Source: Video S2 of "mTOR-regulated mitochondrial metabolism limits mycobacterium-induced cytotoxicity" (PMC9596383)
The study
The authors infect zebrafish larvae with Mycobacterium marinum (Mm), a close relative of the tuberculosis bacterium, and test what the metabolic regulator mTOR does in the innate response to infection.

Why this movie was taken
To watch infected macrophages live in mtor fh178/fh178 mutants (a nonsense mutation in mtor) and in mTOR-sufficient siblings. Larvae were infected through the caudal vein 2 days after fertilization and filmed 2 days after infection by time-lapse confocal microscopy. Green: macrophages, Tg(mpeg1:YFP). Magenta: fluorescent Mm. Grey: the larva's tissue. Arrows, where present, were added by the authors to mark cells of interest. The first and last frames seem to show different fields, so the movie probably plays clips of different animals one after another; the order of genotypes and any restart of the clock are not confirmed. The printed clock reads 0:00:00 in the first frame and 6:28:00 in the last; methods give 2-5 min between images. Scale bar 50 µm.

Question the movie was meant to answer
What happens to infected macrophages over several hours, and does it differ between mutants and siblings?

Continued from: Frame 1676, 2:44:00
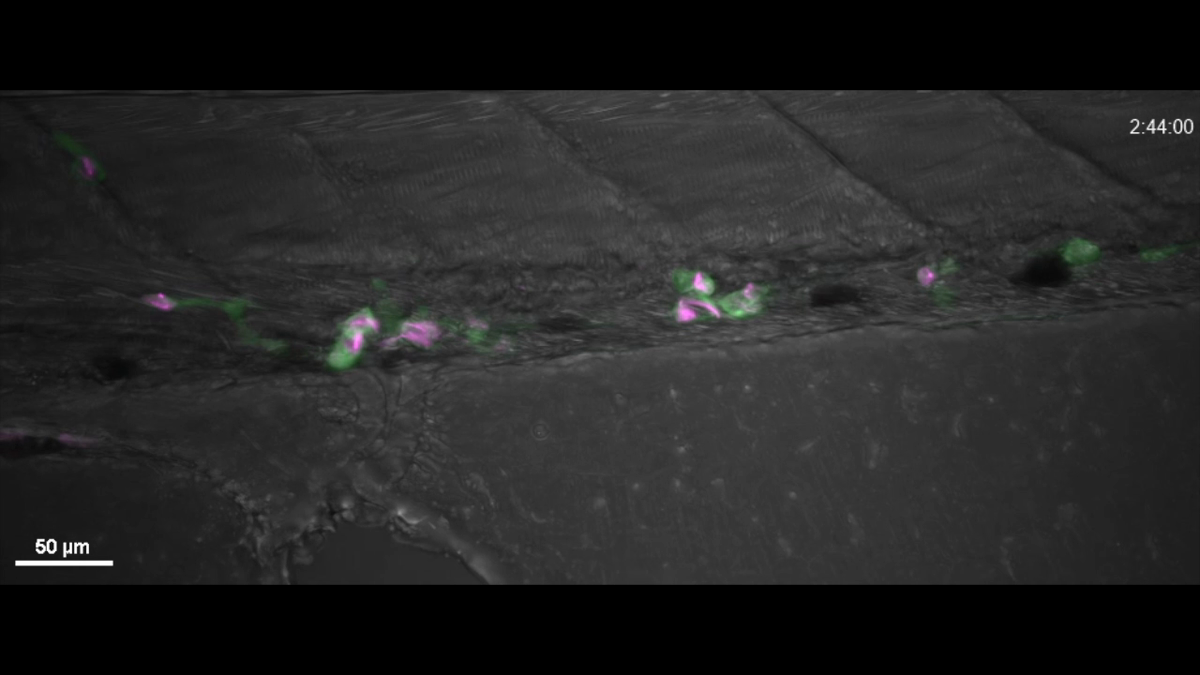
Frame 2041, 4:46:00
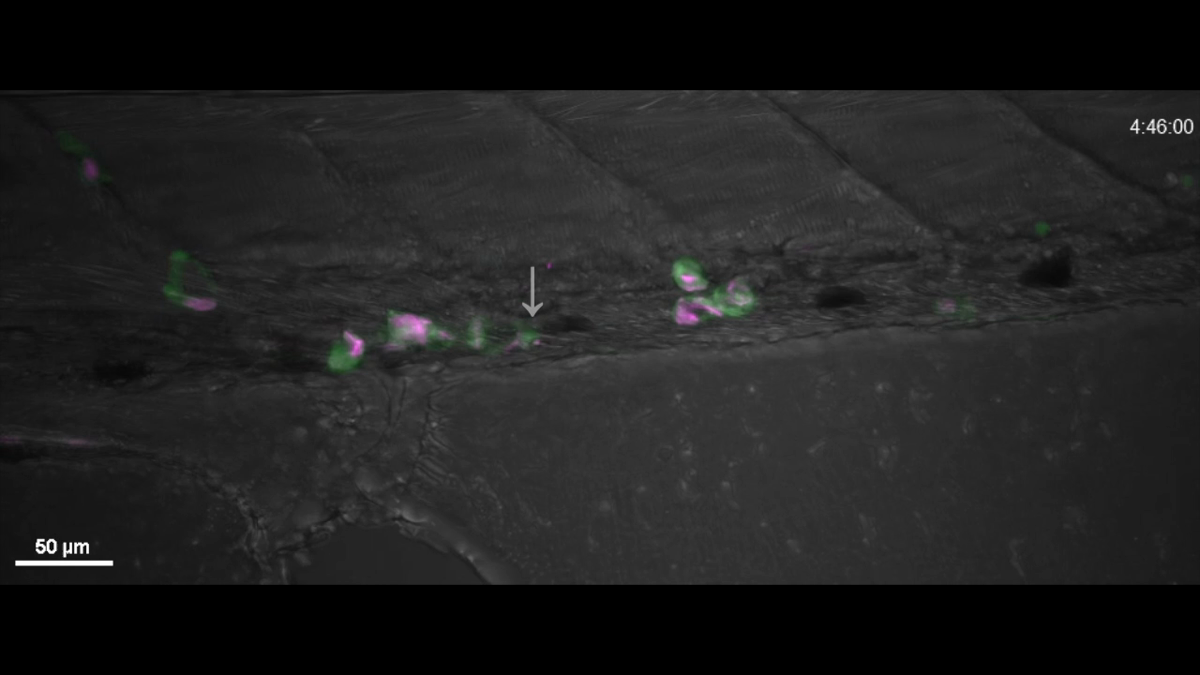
Mutant macrophages still seek out bacteria after host loss, so death in this mtor-/- larva is followed by probable re-uptake, here by a cell that is already infected. From about 3:54 the upper, Mm-bearing part of the surviving infected pair member draws toward the exposed Mm mass. It parts from the lower cell by 4:02, showing that two hosts had been lying together, and by 4:12 its YFP and Mm overlap the mass, with more YFP on the far side. One macrophage therefore probably takes on a heavier load, although overlap in depth is not excluded.

A little farther along, the arrowed site loses a second host more slowly. A small infected macrophage still shows YFP around Mm fragments at 4:12, dims through the next 20 minutes and is almost gone by 4:40, leaving the fragments. A motile macrophage stretches past them, rounds up beyond, then turns back and by 4:46:00 overlaps them. It may be following bacterial or dead-cell signals, but contact does not yet prove uptake. A bare Mm clump that arrived near 3:40 meets the oval macrophage and vanishes as a separate clump by 4:26, perhaps engulfed.

The largely bare mass in the next group persists, so clearance is incomplete, and re-uptake may simply give Mm new hosts.

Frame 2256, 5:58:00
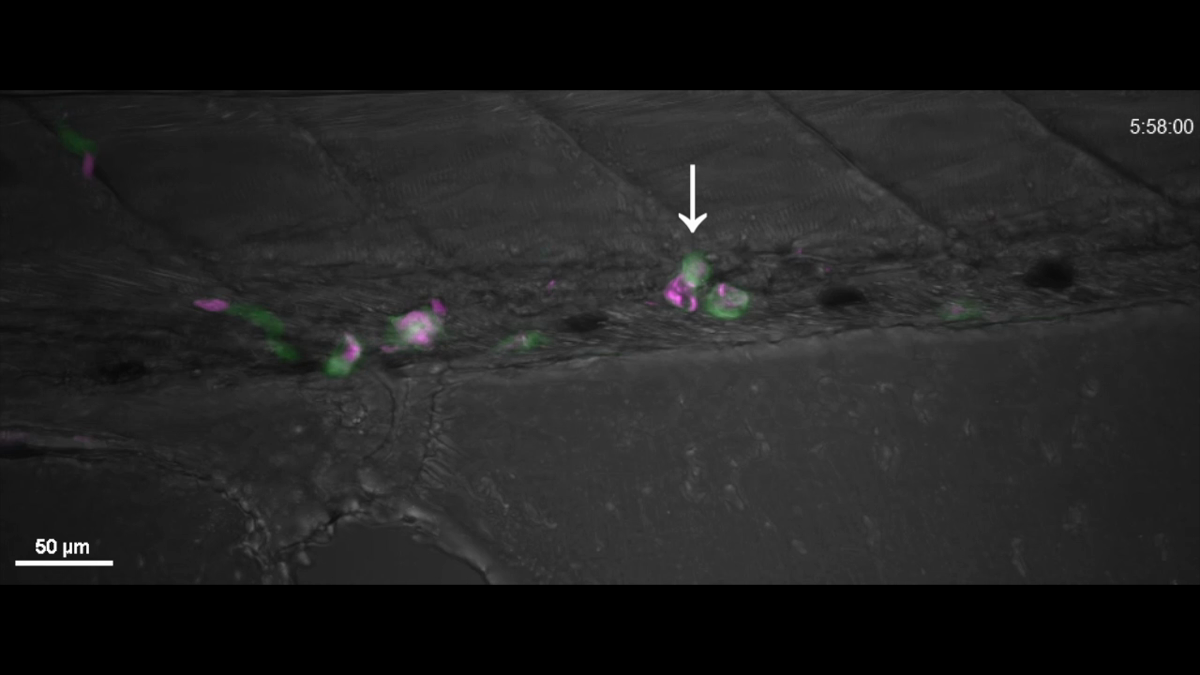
A mutant macrophage loses its host YFP almost at once, and a second arrowed one is rounding up as if it may follow. The arrow at 5:24-5:34 marks the oval macrophage between the re-uptake site and the fragments. It stretches thin around small Mm patches, and between 5:28 and 5:30 its YFP drops out, leaving a bare Mm clump. The larger host beside it stays bright, so focus is an unlikely cause and rapid membrane failure fits. The cell had probably taken up free Mm an hour earlier, so acquiring exposed bacteria may pass the risk to the next host. The new bare clump then draws up against the re-uptake host, perhaps pulled by that macrophage.

The macrophage arrowed next, in the group farther along, encloses an Mm bar and presses against the largely bare mass below. By 5:56:00 its YFP has become a smooth, dimmer ball, and Mm is still faintly visible inside it at 5:58:00. Swelling and loss of cell shape within minutes fit early lytic death, in which a failing membrane lets in water, but YFP remains, so rupture is not complete.

The re-uptake host keeps its YFP more than an hour later. The small fragments farther along still overlap a reshaping macrophage, so uptake there is now likelier.

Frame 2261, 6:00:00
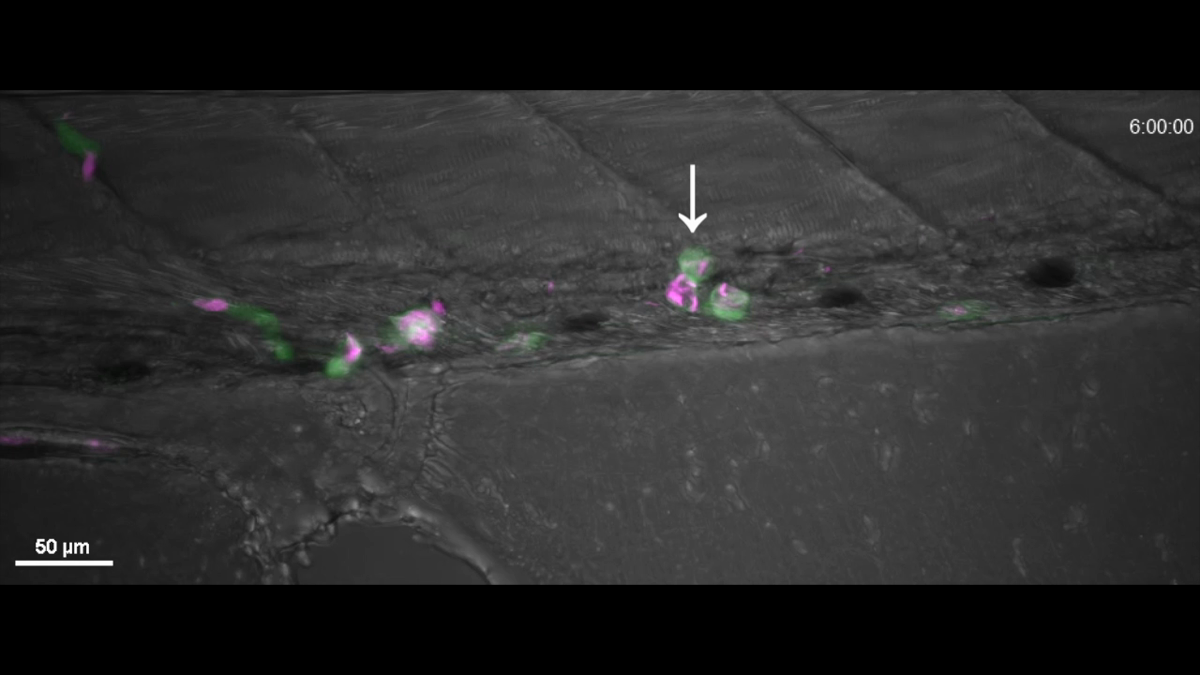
The arrowed mutant macrophage still holds Mm and has not ruptured. A short Mm bar is now plainly visible within its rounded YFP body, distinct from the largely bare mass below. The bar has probably turned or come into better focus, since quick uptake from the mass below is unlikely within two minutes.

The cell stays ball-shaped and broadens, from about 12 µm across at 5:56:00 to about 15 µm now, while its infected neighbour hardly changes size. Swelling before lytic death would fit, with water entering while the membrane still retains cytosolic YFP, although the brighter image could exaggerate the growth. The neighbour remains rounded and YFP-bright, and the other hosts are largely unchanged. Thin Mm-channel streaks show again along a tissue slit below the vein; they were also visible earlier when the image brightened, so they are not new growth.

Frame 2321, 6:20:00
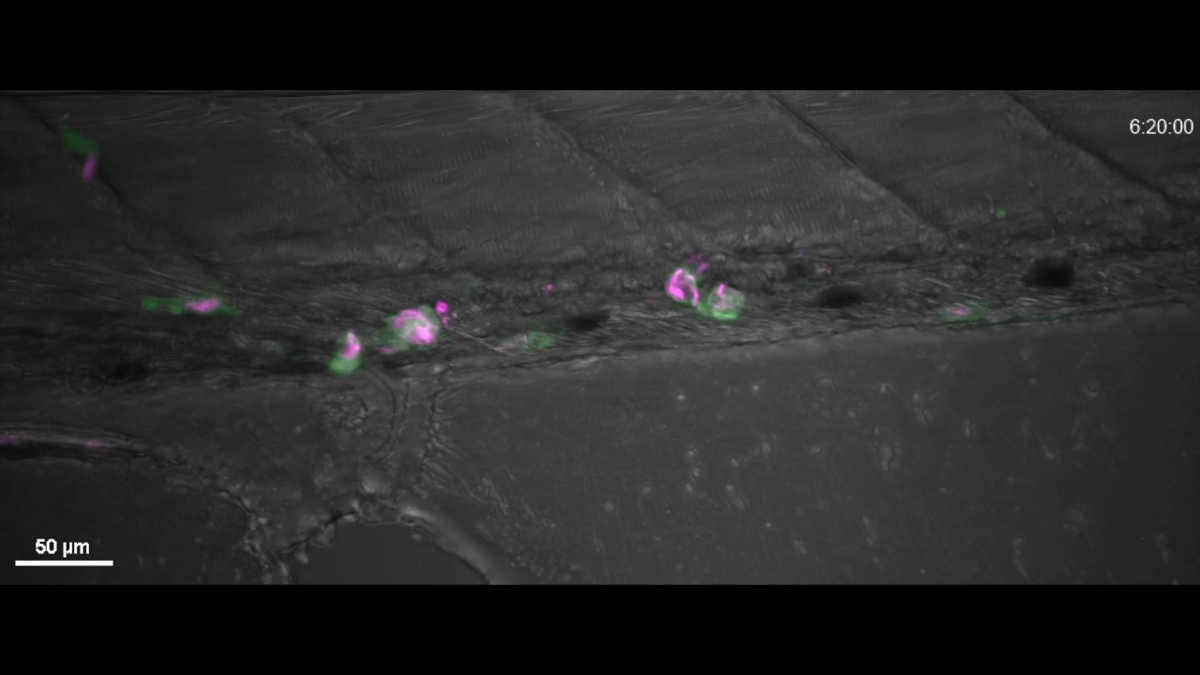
The arrowed mutant macrophage has now almost certainly lysed. Between 6:00:00 and 6:04:00 its ball-shaped YFP body vanishes, leaving faint Mm streaks where it sat, and the YFP does not return over the next 16 minutes. Its infected neighbour stays YFP-bright, so neither the slight image dimming nor a focus shift explains the loss. Rounding for several minutes followed by abrupt cytosol loss supports the swelling interpretation: the membrane probably failed under osmotic stress and released soluble YFP, while the larger bacteria stayed behind. Apoptosis would more typically shrink and fragment a cell. The trigger remains invisible, and the thin YFP edging beside the older Mm mass could be residue or a neighbour's process.

Infection alone does not immobilize mutant macrophages: the slender infected cell pulls in its long rear by about 6:06:00, then extends beyond its nearly stationary Mm cargo by 6:20:00. No macrophage has visibly engulfed the newly exposed bacteria.

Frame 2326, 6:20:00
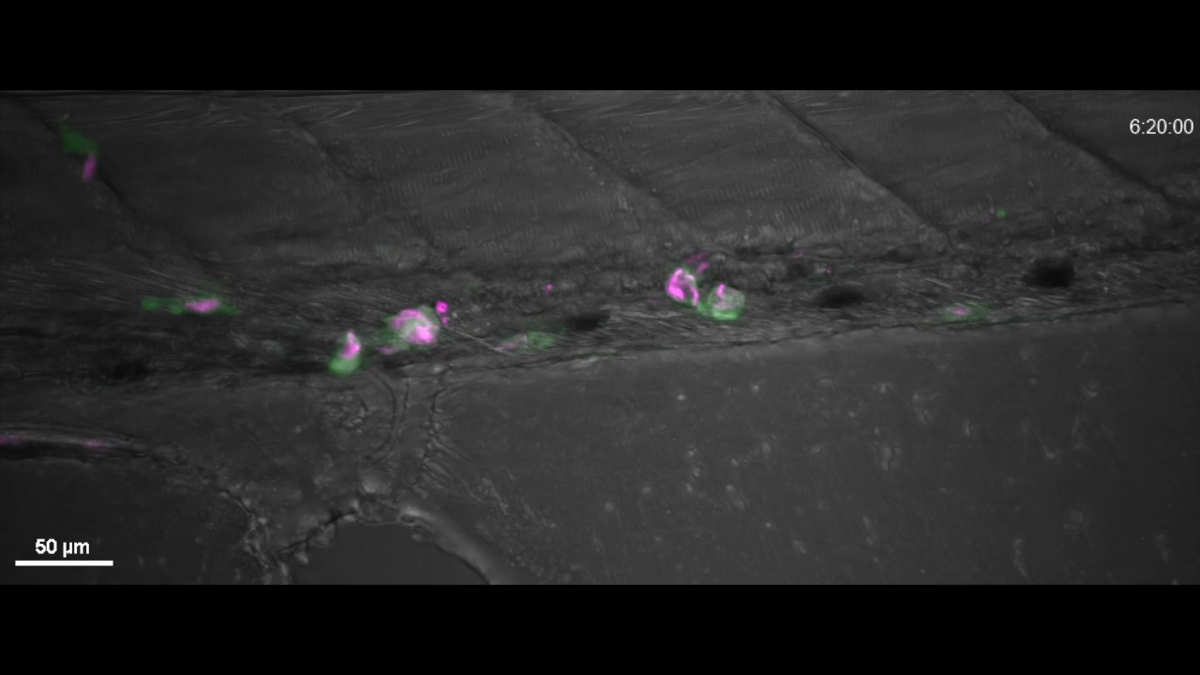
The mutant macrophages and their Mm have not visibly changed, because the clock still reads 6:20:00 and this is the same moment shown again. No biological time has passed, so the stillness says nothing new about host survival, motility or bacterial clearance.

The repeated view does leave the earlier reading intact. Where the arrowed macrophage lysed, faint Mm streaks remain above the older, largely bare Mm mass with no YFP body around them, while the infected neighbour beside them still holds its YFP. The macrophage thought to have re-engulfed Mm also keeps YFP around its large bacterial load. Whether another macrophage takes up the newly exposed bacteria can only be judged once the clock advances.

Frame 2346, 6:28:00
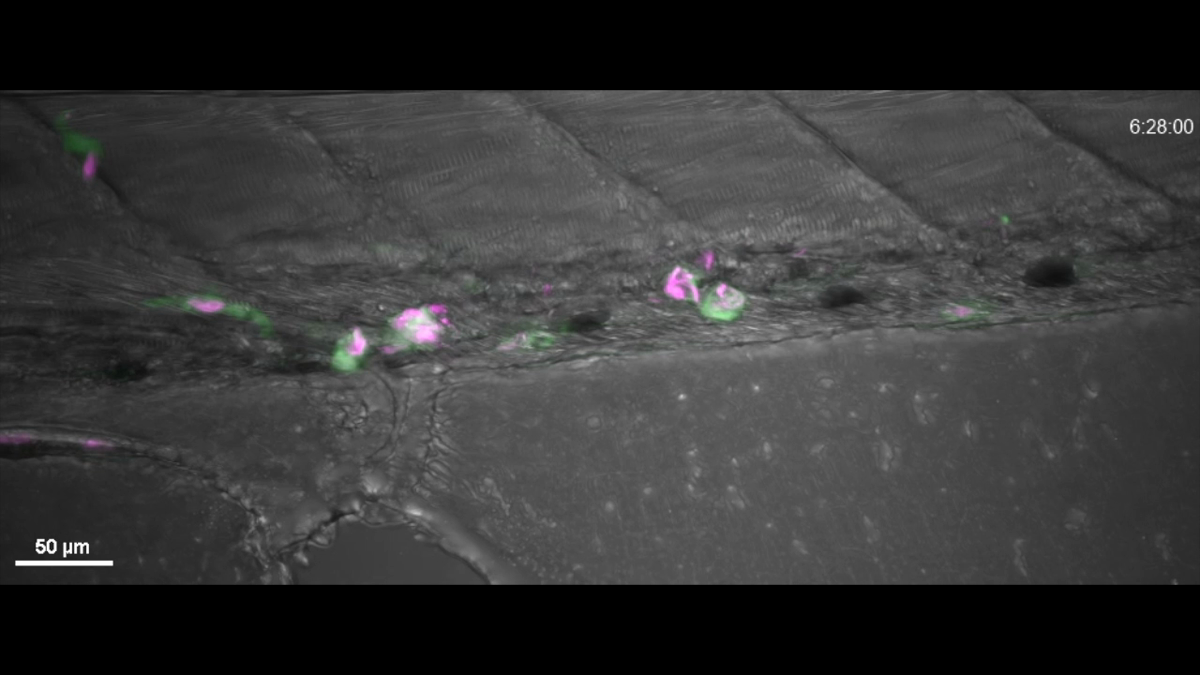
Eight more minutes bring no YFP-positive macrophage around the bacteria left by the lysed mutant cell, so the host loss holds and re-uptake there has not been seen. The streaks gather into an upright Mm bar by 6:28:00. Debris settling, rotation of a bacterial cord or the slight focus change is likelier than growth in so short a time. The infected neighbour keeps its YFP around its own Mm, so contact with a dying cell has not visibly killed it.

Surviving hosts remain active. Between 6:24:00 and 6:28:00 the slender infected macrophage appears to send a long process toward the nearby infected cells while its Mm stays put, although an adjoining macrophage could contribute. The small clump left by the macrophage that lost its YFP near 5:30 now lies pressed against the re-uptake host's main Mm mass, but it remains distinguishable at the edge, so engulfment is not yet shown.

In this mutant, then, repeated host loss exposes Mm while other macrophages still move and probably re-engulf some of it. Two single-larva clips cannot establish a different death rate between genotypes.

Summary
Macrophages in the larval tail house Mm near the caudal vein. They contain it only while the host survives; death exposes bacteria that other macrophages may take up again. In the mtor+ larva, infected macrophages crawl and reshape through 0:17:59 without clear lysis. The arrowed isolated host then loses its YFP at about 1:38–1:48, and macrophages pressed against it engulf the bacteria by about 2:02. A muscle-side host loses its YFP by 1:58; its bare Mm is carried about 33 µm to the next infected group by 3:24. A third host loses its YFP abruptly at 5:14–5:18, leaving bare Mm to the end.

The mtor-/- larva starts with most Mm inside YFP-positive, shape-changing cells. The authors arrow four sites there, and each loses its host: over 2:28–2:36, more slowly over 4:12–4:40, within 5:28–5:30, and at 6:02–6:04 after the cell had swollen into a ball. An already infected neighbour covers the first exposed mass between 3:54 and 4:12. The last host's bacteria remain uncovered at 6:28, beside a surviving infected neighbour. Loss of mTOR-supported mitochondrial metabolism could make hosts fragile, but this movie does not measure metabolism. In a companion movie of cultured macrophages, the mitochondrial signal of one cell touching bacteria fades hours before a signal that is probably a death dye appears.

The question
Partly. Infected macrophages can stay motile for hours, yet in both larvae some lose their YFP and leave Mm behind, and other macrophages gather, carry or engulf it. Surviving neighbours argue against a general focus shift. The mutant shows four arrowed losses against one in the sibling, from a field with fewer macrophages, so the clips lean toward more frequent death in mutants. The unarrowed sibling loss at 5:14–5:18 shows that arrows do not count every event. With one larva per genotype and different starting burdens, the rate difference is suggested rather than established. Neither a failure to move nor a failure to engulf explains the mutant's losses.

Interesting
1. Loss of YFP runs at different speeds: within about two minutes in two mutant hosts, one of them after balling, about eight to ten minutes in another mutant host and the arrowed sibling, and longer at one mutant site. They could be different death routes, or one route seen at different depths. Rapid membrane failure is likely in the fastest cases; more than one route is only a guess. Full-depth imaging with propidium iodide and a mitochondrial potential dye would test this.

2. Taking up exposed bacteria may endanger the next host. The mutant oval macrophage met a free Mm clump at about 4:24 and lost its own YFP an hour later, whereas the macrophage that covered the larger mass from 4:12 was still bright at 6:28. Confidence in the sequence is moderate, in cause and effect low. Tracking load and survival per cell, with mosaic mtor rescue, would test it.

3. Exposed Mm stays as compact masses and bars that macrophages can haul and cover whole. Cord-like aggregation may preserve the bacteria for re-uptake. Confidence is high for re-uptake of the isolated sibling clump, moderate for the mutant mass and low for cording. Photoconverting macrophages would distinguish old from new hosts, and cording-deficient Mm would test persistence.

